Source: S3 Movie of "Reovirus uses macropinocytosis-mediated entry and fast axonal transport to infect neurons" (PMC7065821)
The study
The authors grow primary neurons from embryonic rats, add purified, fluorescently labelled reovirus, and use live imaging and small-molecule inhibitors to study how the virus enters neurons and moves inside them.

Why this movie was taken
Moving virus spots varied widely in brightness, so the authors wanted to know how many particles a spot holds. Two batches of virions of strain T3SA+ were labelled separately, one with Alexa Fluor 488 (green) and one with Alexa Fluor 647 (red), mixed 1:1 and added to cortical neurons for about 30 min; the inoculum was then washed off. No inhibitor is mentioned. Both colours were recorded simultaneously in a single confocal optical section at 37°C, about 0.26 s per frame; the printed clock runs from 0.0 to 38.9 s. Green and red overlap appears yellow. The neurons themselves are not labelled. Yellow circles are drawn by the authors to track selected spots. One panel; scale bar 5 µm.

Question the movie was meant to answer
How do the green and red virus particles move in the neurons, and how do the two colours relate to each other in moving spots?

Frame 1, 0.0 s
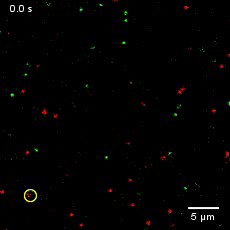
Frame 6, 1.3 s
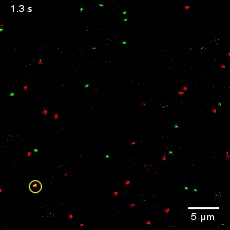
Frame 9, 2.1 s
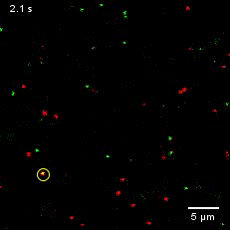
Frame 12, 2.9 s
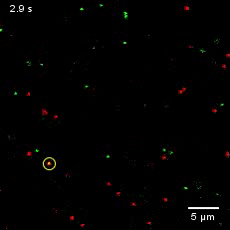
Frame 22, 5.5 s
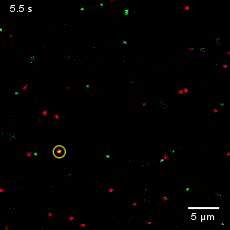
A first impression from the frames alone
Lasting dual label is almost confined to moving carriers, while stationary spots are nearly all single-label. Seen: several running carriers keep both labels for long distances (0.5 to 8.4 s, 9.4 to 17.0 s, 17.2 to 18.8 s, 23.5 to 36.3 s, and 29.5 to about 36 s), whereas the many spots that stay put for most of the movie show one label. Overlaps in the mixed group come apart. Inference: with independent 1:1 loading, at least half of spots holding two or more virions should be mixed, so the scarcity of mixed stationary spots suggests most hold one virion, or a clump formed before the batches were mixed. Moving carriers would then be enriched for multiple virions, through sorting into shared endosomes, or because multi-virion carriers move better. This uses population statistics to sharpen my statement that particle number is open. Circling does not create the stationary result, but the field may have been chosen for its dual-label runs.

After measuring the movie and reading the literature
Parked virus spots carry one colour only
In one hand-picked field of neurons given a mix of red and green virus, none of 28 long-parked spots carried both colours for long, while 5 of 13 travelling spots did; this fits lone viruses stuck outside cells and viruses pooled inside moving vesicles, although neither location was tested here.

What cannot be tested comes first. There is one two-colour movie, chosen by the authors for its two-colour runs, with no surface label and no single-virion calibration. Where each spot sits, and how many virions it holds, is inference.

What is seen is clear. Rat cortical neurons received two separately dyed batches of reovirus mixed 1:1. I tracked spots without regard to the drawn circles, measuring colour so as to cancel the codec's bleeding between channels. Of 28 long-lived stationary spots, 19 were red, 9 green and none mixed. Among shorter stationary tracks, one site looked mixed in most frames; it is a green spot that a wandering red spot overlaps and then leaves. A faint site was partly mixed, probably through spill from a drawn circle. Of 13 movers, 5 kept both colours and 8 did not; across nine thresholds the contrast with 0/28 stays at p 0.0006 to 0.004. Because the field was chosen, the fairer comparison is the paper's 21% of 1072 transported spots: at that rate 0/28 has a chance of 0.0014. A second colour at one third of the main one would have been seen; a much weaker one could be missed.

The explanation is mostly ordinary. The paper says most puncta are stationary, uninternalised virions on receptors or the dish, and its staining shows many puncta still outside at 40 min. Lone virions outside have one colour; moving vesicles could have gathered both. Stationary spots vary little in brightness (CV 0.20 to 0.23), and mixed carriers hold about one to two such units of each colour. If loading is independent, no more than roughly a quarter of stationary spots hold several virions.

Some results go against the reader's wider claim. Most movers here are single-coloured and similarly fast. In Movie S1 movers were dimmer than stationary spots, not brighter, though that test is confounded. So nothing supports the idea that heavier carriers move better. Single-batch clumps remain possible. Movie S4, with dextran, is too noisy.

Little is left as new. The paper plots colour only for transported spots, and its kymograph shows stationary green-only lines without remark. An aquareovirus is already described as single at the membrane and grouped later in larger vesicles. The added point is that, in this field, stationary spots serve as a built-in control against the two batches having stuck together in the mixed inoculum.

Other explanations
1. Single-batch clumps formed before mixing would also be single-coloured. Against: narrow intensities (CV 0.20-0.23). Not excluded without calibration. Likelihood 0.15.
2. Multi-virion carriers move better. No direct test possible here; what bears on it is against: 8 of 13 movers are single-coloured and reach similar speeds (1.0-2.9 um/s for most), and S1 movers are dimmer, not brighter. Likelihood 0.04.
3. Weak second labels lost to display clipping or chroma compression: excluded at about one third of the main label or more, not below. Likelihood 0.06.
4. Field selection: inflates 5/13 but does not explain 0/28 against the unselected 21%; still one field. Likelihood that unselected fields show no real difference: 0.05.
5. Chance crossings as dual movers: rejected for the tracked carriers, which hold both colours over about 3-12 um with simultaneous recording; a real chance overlap (y 67, x 46) comes apart.

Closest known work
Nearest: PMC7065821 (source, opened in passages and figures): same data; reports dual label in movers and calls stationary puncta uninternalised, but does not compare their colours. That comparison is all that is left as new.
PMC6256031 (opened in passages): aquareovirus in non-neuronal cells; single membrane-bound particles, later several in larger vesicles by electron microscopy. Same single-outside, pooled-inside pattern; no two-batch label, axons or stationary/moving comparison.
PMC2677547 (opened in passages): canine adenovirus in motor axons, with dextran, in non-acidic Rab7 organelles; no two-batch counting in the passages read.
PMC4963122 (opened in passages): uptake of single rabies-G virions by neurons; no mixed-batch test in the passages read.

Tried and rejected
Raw red/green ratios (green spots are desaturated by the codec). The y 67, x 46 site as a mixed stationary spot (a red spot passes and leaves). The first mover count of 'about 14', merged by eye, replaced by a rule and nine thresholds. S1 brightness went against the load idea but is confounded. S4 too noisy to carry weight. A late green carrier turning yellow (frames 149-150) is too short to judge and was counted as single.

